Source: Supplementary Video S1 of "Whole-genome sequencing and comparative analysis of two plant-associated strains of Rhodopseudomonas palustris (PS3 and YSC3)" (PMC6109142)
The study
The authors sequence and compare the genomes of two strains of the phototrophic purple non-sulfur bacterium R. palustris, both isolated from Taiwanese paddy soils. Earlier work found that PS3 promotes plant growth and YSC3 does not. CGA009 is the reference strain. They also compare traits thought to matter for root colonization, such as chemotaxis, cell motility and biofilm formation.

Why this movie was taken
It is one of three matching movies, one per strain (PS3, YSC3, CGA009), made alongside the comparison of flagella-related genes. This one shows strain PS3, sampled from a culture broth incubated for 24 h and viewed under a microscope. Single panel. No fluorescent marker or stain is mentioned; the cells appear dark on a grey background. No treatment such as root exudate is mentioned for this sample. The type of microscope, magnification, scale and frame interval are not given, and no clock or scale bar is visible in the frames supplied.

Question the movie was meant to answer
Do PS3 cells move in this sample and, if so, how much and how fast?

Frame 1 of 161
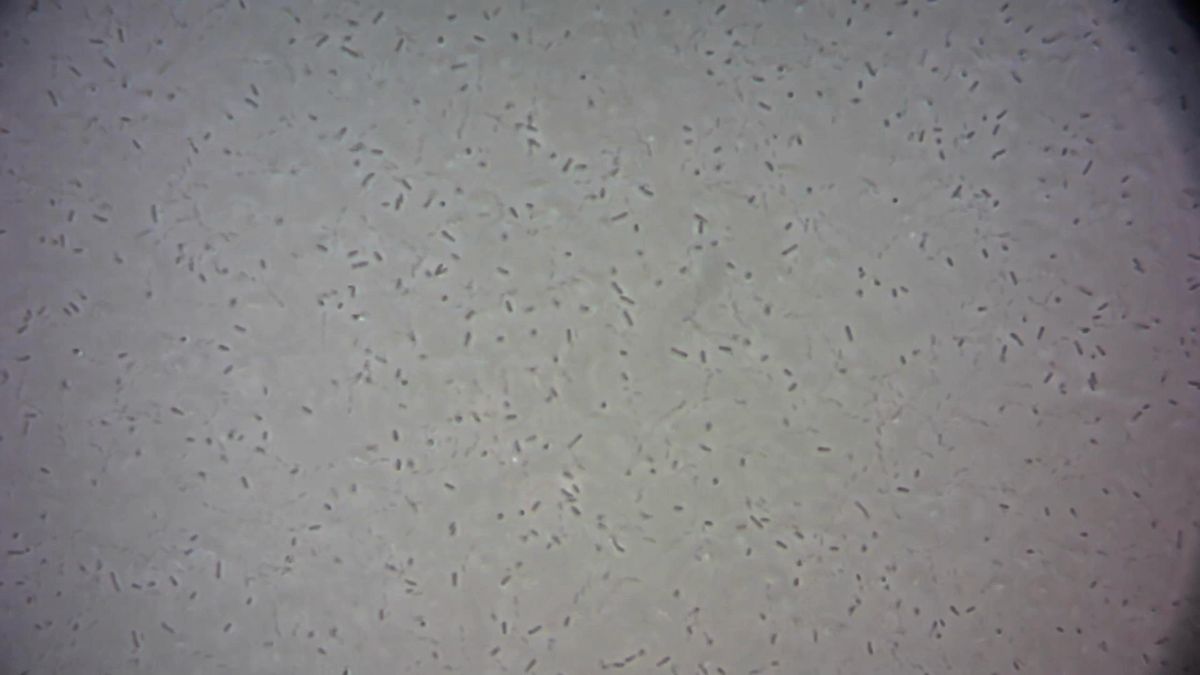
This is a population of *Rhodopseudomonas palustris* PS3, single-celled phototrophic rods suspended in broth after 24 h of culture. In this species, division is known to be asymmetric: a mother cell buds off a daughter at one pole, and that daughter typically carries a flagellum at or near its pole. Ion flow through the flagellar motor turns the filament and pushes the cell forward, while chemotaxis proteins adjust the motor to bias its path. Such swimming could help a soil strain reach a root, so the movie asks whether PS3 cells actually move and how vigorously.

The cells are mostly separate and spread across the field as short rods lying in all directions, with no large clumps, so many are probably free to swim. The dot-like ones are probably rods seen end-on, and the few longer or end-to-end pairs may be dividing. Among the sharp rods run faint, thin, curved and beaded streaks, longer than a cell. These could be fast swimmers smeared during exposure or by video compression, or debris; flagella themselves are normally too thin to see this way. One frame cannot prove movement. Sharp cells that stay put, jiggle by Brownian motion, drift together or travel independently will separate the possibilities.

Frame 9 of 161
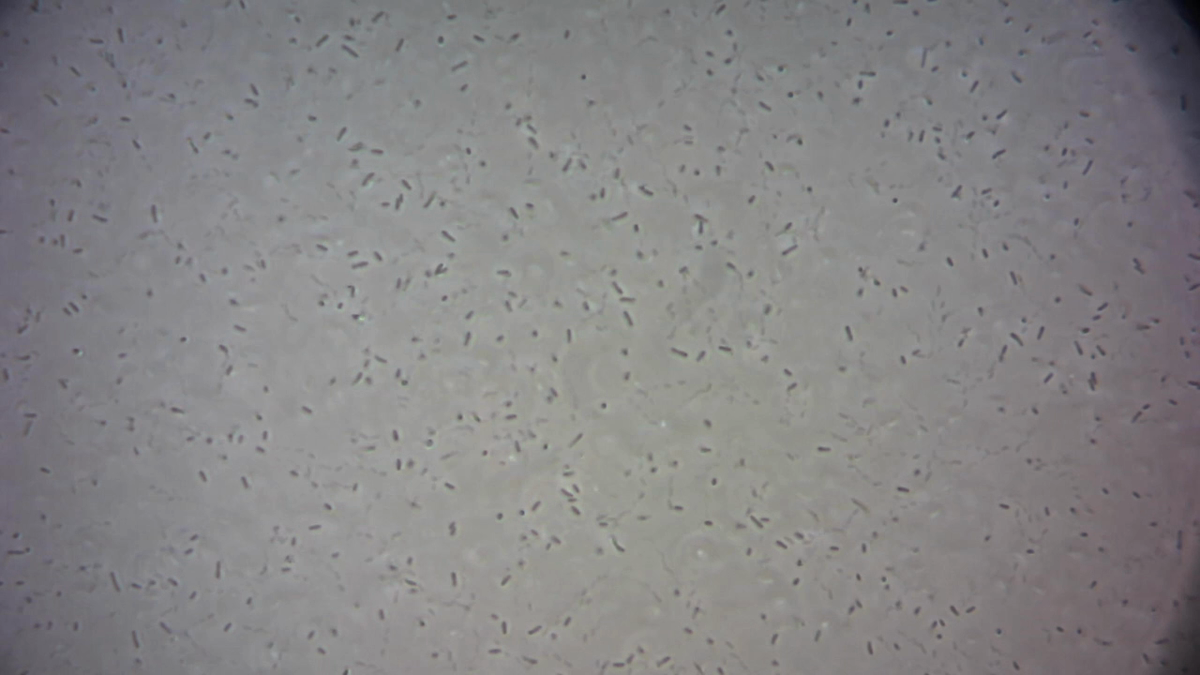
PS3 is a mixed population: most of the sharp rods stay at one spot while other cells swim between them. Among cells that can be followed, held rods outnumber swimmers by more than two to one, which corrects my guess that most of the separate rods were free. The held cells are not rigid, however. Many rock about their spot, and one rod toward the upper right swings from one slant to the opposite one without leaving its place, as expected of a cell held at one end rather than glued flat. A polar adhesin or simple settling could hold it, and these frames cannot say which.

The faint curved streaks are probably the recent paths of swimmers, because each new image, every two or three frames, retains part of the images before it. The dark head of a trail advances about one body length per new image, in any direction, beside rods that do not drift, which rules out bulk flow. Curved paths would suit swimming near a surface, as known for E. coli (PMC4438609). Speed in real units still needs a scale and a frame interval.

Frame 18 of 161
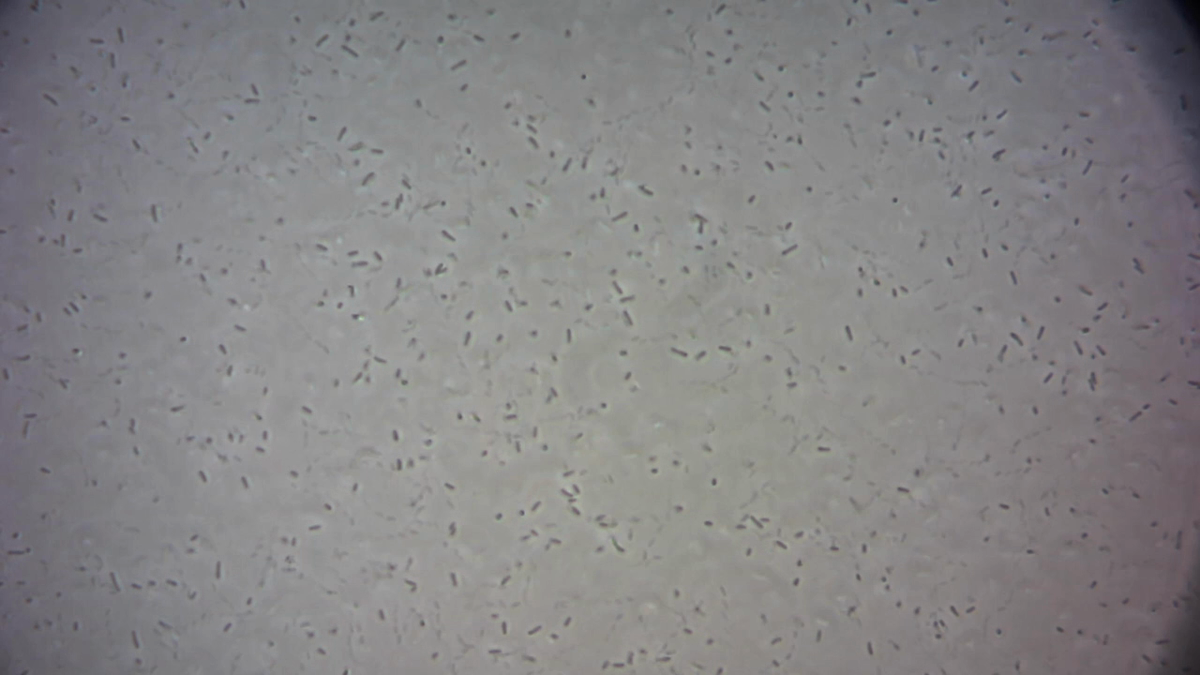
PS3 stays in the same two states, and the held rods now divide by how firmly they are held. The parallel pair at the left keeps its spacing and angle, and the outer two rods of the central row of three hold theirs. The middle rod of that row, however, swings from steep to nearly flat without leaving its place, and the rod toward the upper right goes on turning through crosswise. Contact that resists displacement but not rotation fits attachment at one end. The turning could come from Brownian motion or from the cell's own motor. A stationary rod need not lack a flagellum: its motor may be stopped, or too weak to break the contact.

Between them, nearly 200 cells in a single image can be followed swimming, against about 400 held, and they share no common direction, as expected of cells driving themselves rather than being carried by flow. Their streaks linger because each image retains part of earlier ones, so the length of a streak is not the distance swum per image. No clear switch between attached and swimming can be followed here.

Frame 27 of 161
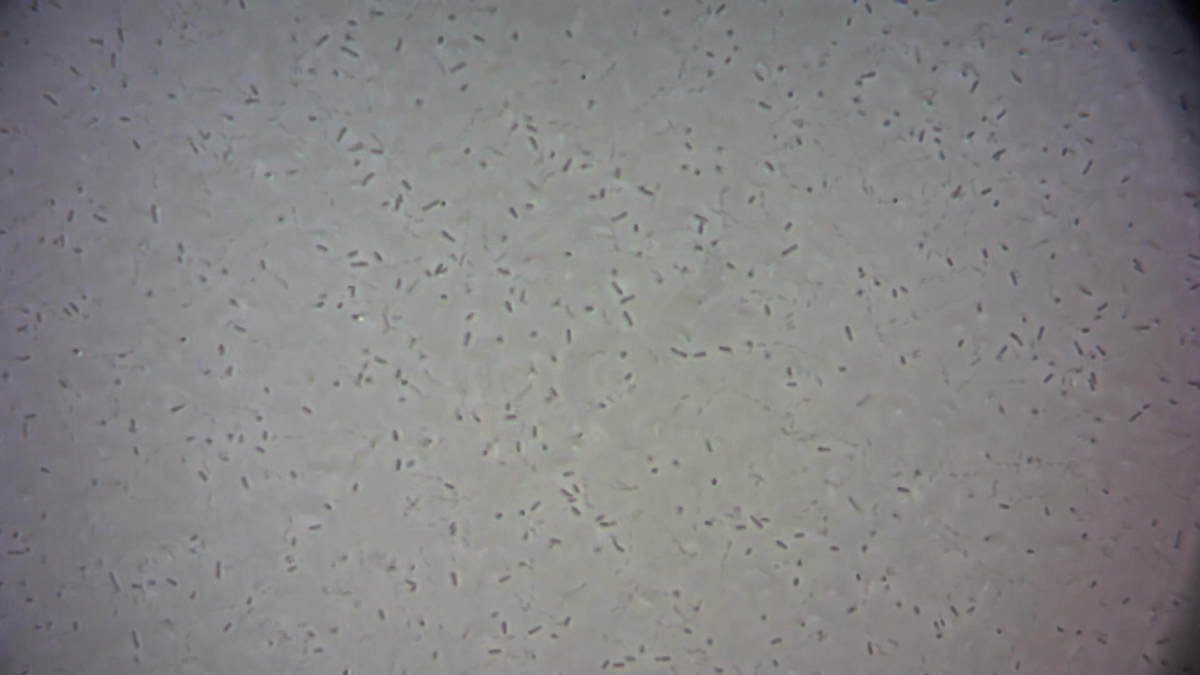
PS3 keeps about a third of its followable cells swimming, with no sign that the balance has shifted. The held cells go on turning in place: the rod toward the upper right has now swung through about half a circle, always the same way, and above the centre a rod beside a fixed slanted one changes from steep to crosswise. The parallel pair at the left does not turn, so the firmness of attachment differs between cells. In the group toward the left, small cells pass between fixed rods, so not every member of that cluster is held.

Trails present at the start have gone and others lie elsewhere, at many angles. The rows of roughly even beads are one cell's successive positions kept in the image, each about a body length from the last, which shows steady running rather than Brownian wandering. Individual swimmers can be followed along such rows, and their heading usually changes only slightly from one image to the next. No reversal or chemotactic turn is clear.

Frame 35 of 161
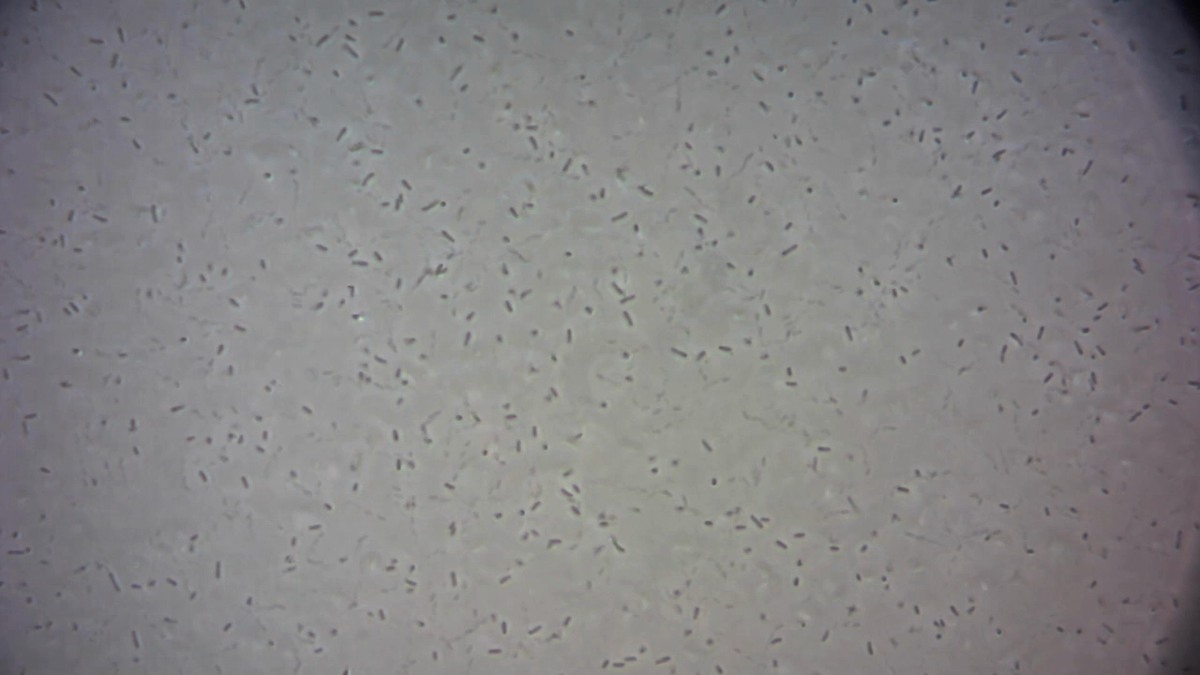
PS3's held cells now show pivoting clearly, because two rods can be watched turning in small successive steps. Above the centre, a rod beside a fixed slanted one swings from crosswise to steep about one end, while its neighbour keeps its angle. Left of centre, another short rod turns from steep to nearly flat, about 20 degrees or more per new image and always the same way. Repeated steps in one direction make cell exchange unlikely. A flagellar motor working against a fixed pole would turn a cell like this, though a run of Brownian steps cannot be excluded over so few images.

Toward the left, a thin upright streak forms beneath two dot-like cells, then breaks into shorter pieces. The two cells do not shift with it, which fits cells swimming past rather than flow.

Faint trails cover no more of the field than before, and about 200 swimmers can still be followed per image, so nothing suggests that more cells have switched their motors on.

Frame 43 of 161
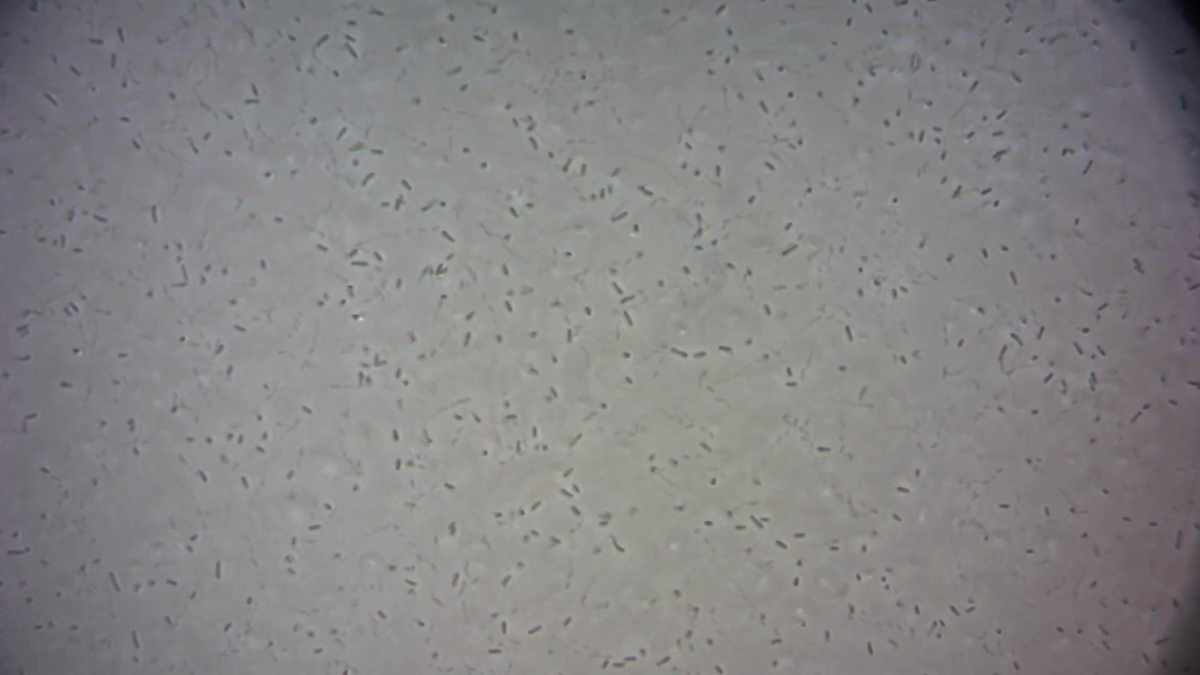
Two more PS3 cells come to rest on the surface at the left. Below two dot-like cells, a slanted rod is in place early in the interval, and within the next image or two a steep rod stands at its end, the two forming an L. Both then stay, visible side by side in every image, so they are two cells rather than one rod in two positions. How they arrived is not clear, but swimmers were crossing this spot just before.

Left of centre, the turning rod continues in the same direction through most of a half circle, which strengthens the case for a motor turning a cell held at one end.

Swimmers keep crossing the held layer without dislodging it. Beside the dense group toward the right, several can be followed separately on different courses, so the cornered trail there probably joins the paths of different cells rather than recording one sharp turn. A swimming bacterium disturbs fluid only over short distances and too weakly to break a firm contact, so unmoved neighbours fit attachment. The distance covered is still about one body length per new image.

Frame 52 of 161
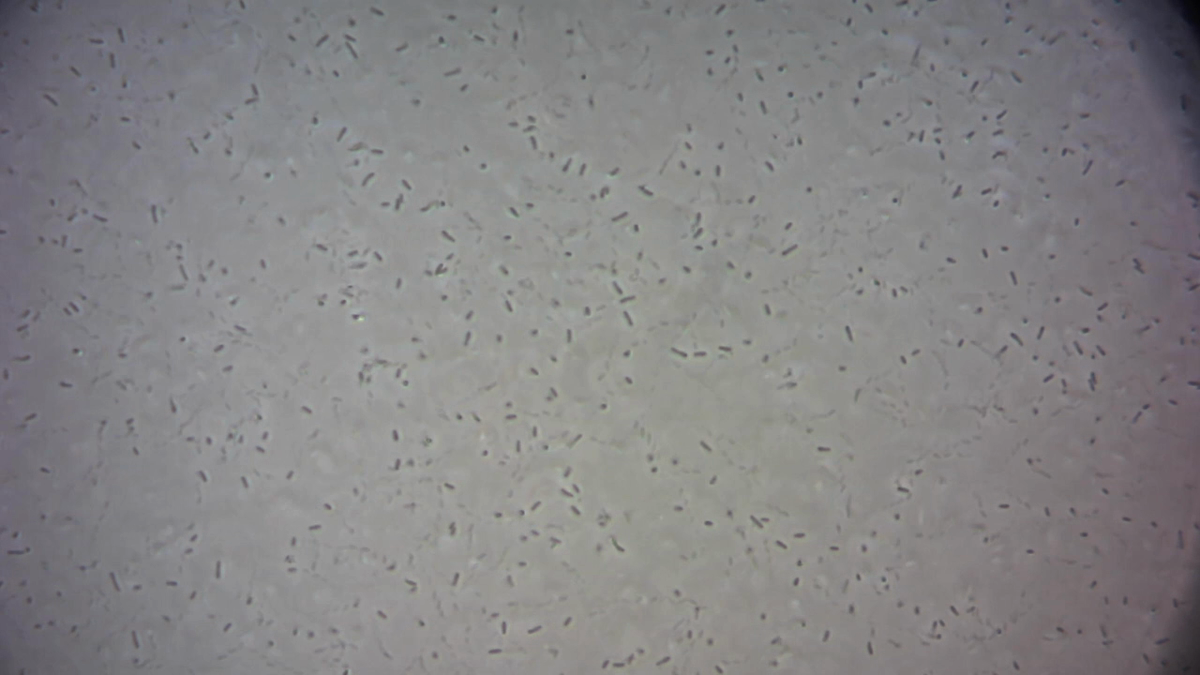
PS3's held layer keeps its newcomers: both rods of the L at the left stay in place throughout, the crosswise foot as well as the steep arm. Left of centre, the rod that is turning in place passes upright and goes on the same way, now more than half a circle in all, with its centre barely moving.

Swimmers pass close to held cells without displacing them. Several come within a few body lengths of the central row of three, whose outer rods keep place and angle, and toward the upper left a small cell reaches a fixed pair of rods and overlaps the lower one late in the interval. The broken diagonal row of marks leading there probably records such an approach; whether the cell stays cannot yet be told.

Faint traces across the field change together from one frame to the next because a new image arrives only every two or three frames. Such a step is therefore simply every swimmer moving on by about one body length, and the straight horizontal streak beside the left-hand cluster fades as its swimmer leaves.

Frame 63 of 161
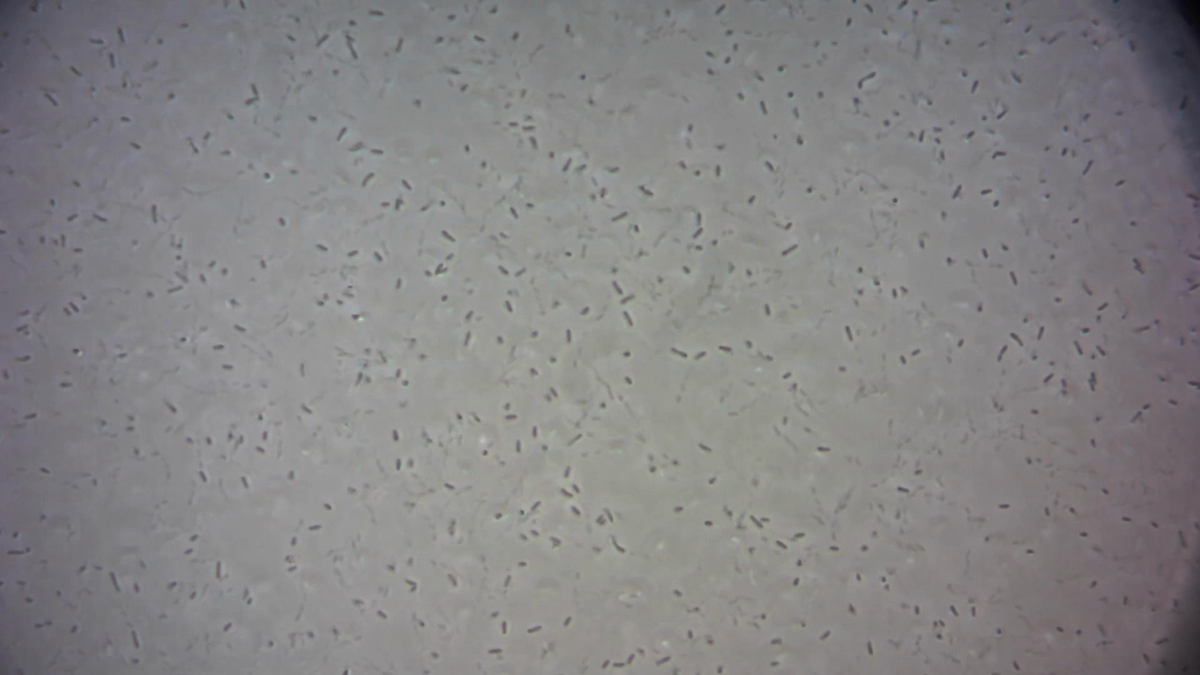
A held PS3 cell leaves its place in this interval. In the small cluster to the right of the L, a long, nearly horizontal rod that had rocked in place below a shorter slanted one stays until about midway, then breaks up into fragments and is gone from its spot by the end, while the two rods beside it remain. It probably detached, turned on its end, or was knocked free; its path away is not resolved.

In the L, both cells are still present. The crosswise foot holds, while the steep rod leans over further late in the interval, staying beside its neighbour, as a cell held mainly at one end would. The parallel pair at the left keeps its angle, so firmness of attachment differs between cells.

The recording holds one image for five frames near the middle and then skips ahead, so the sudden jump of trails just after it does not show faster swimming. Swimming otherwise continues among the held rods at many angles, at the same step per image on either side of the gap.

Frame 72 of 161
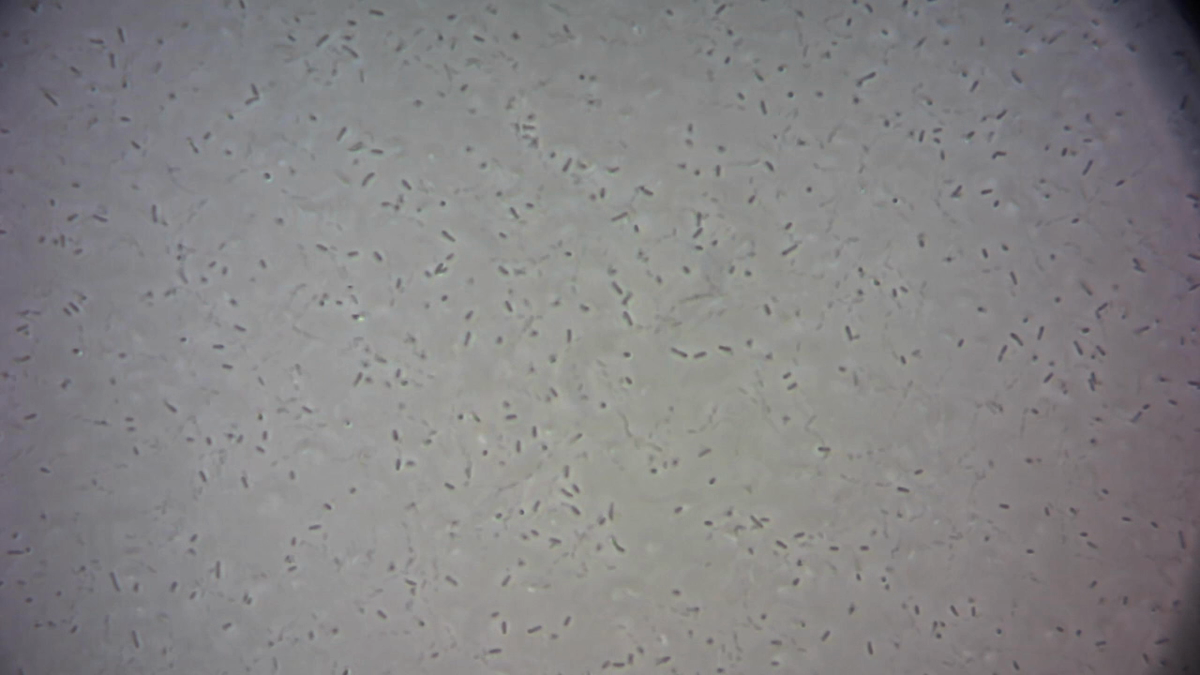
A PS3 cell comes to lie against a held rod at the left. Above the L, a small mark appears near the foot of an isolated steep rod early on, and by the end a short, tilted rod has its inner end at that foot, so the two now make a second, separate L. Its approach is only partly visible, so a swimmer settling or a cell reaching focus are both possible.

In the first L, the steep rod leans back toward upright while the crosswise one stays beside it for most of the interval, then tilts and shifts away near the end. Both are seen in the same images, so these are two cells, and the loosely held one may be leaving. Near the top left, the V-shaped pair keeps both its rods, with the lower one tilted. The parallel pair at the left does not turn.

Thin trails, some wavy, keep moving on at many angles beside unmoved rods, so swimming continues. The joint change in the last step is the next image arriving, which moves every swimmer on together.

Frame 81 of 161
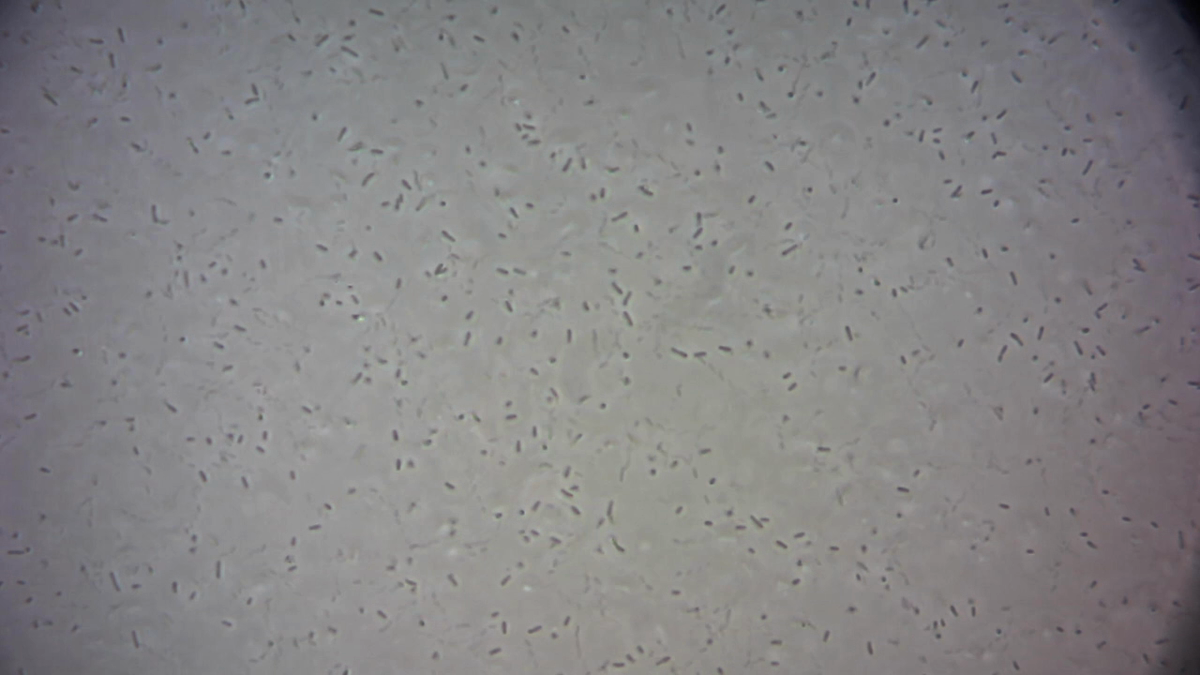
PS3 cells held by one end are now visible as single rods swinging through successive images. At the upper L on the left, the newly arrived rod keeps its inner end at the foot of the steep rod and swings from slanting downward to crosswise, while the steep rod does not turn. In the small cluster to the right of the L, a short slanted rod rises from nearly flat to upright near the end of the interval without leaving its place. The original L lies several body lengths below the upper one and is a separate site: its steep rod turns from leaning to upright and its crosswise partner has gone.

These cells move in steps too small for exchange between neighbours. Brownian motion or a motor could drive them, and the back-and-forth swings seen so far favour neither. The parallel pair does not turn, so it is held more firmly, or along its length.

The wavy trails below centre are gone and an arched streak lies above the small cluster, as swimmers keep crossing between unmoved rods.

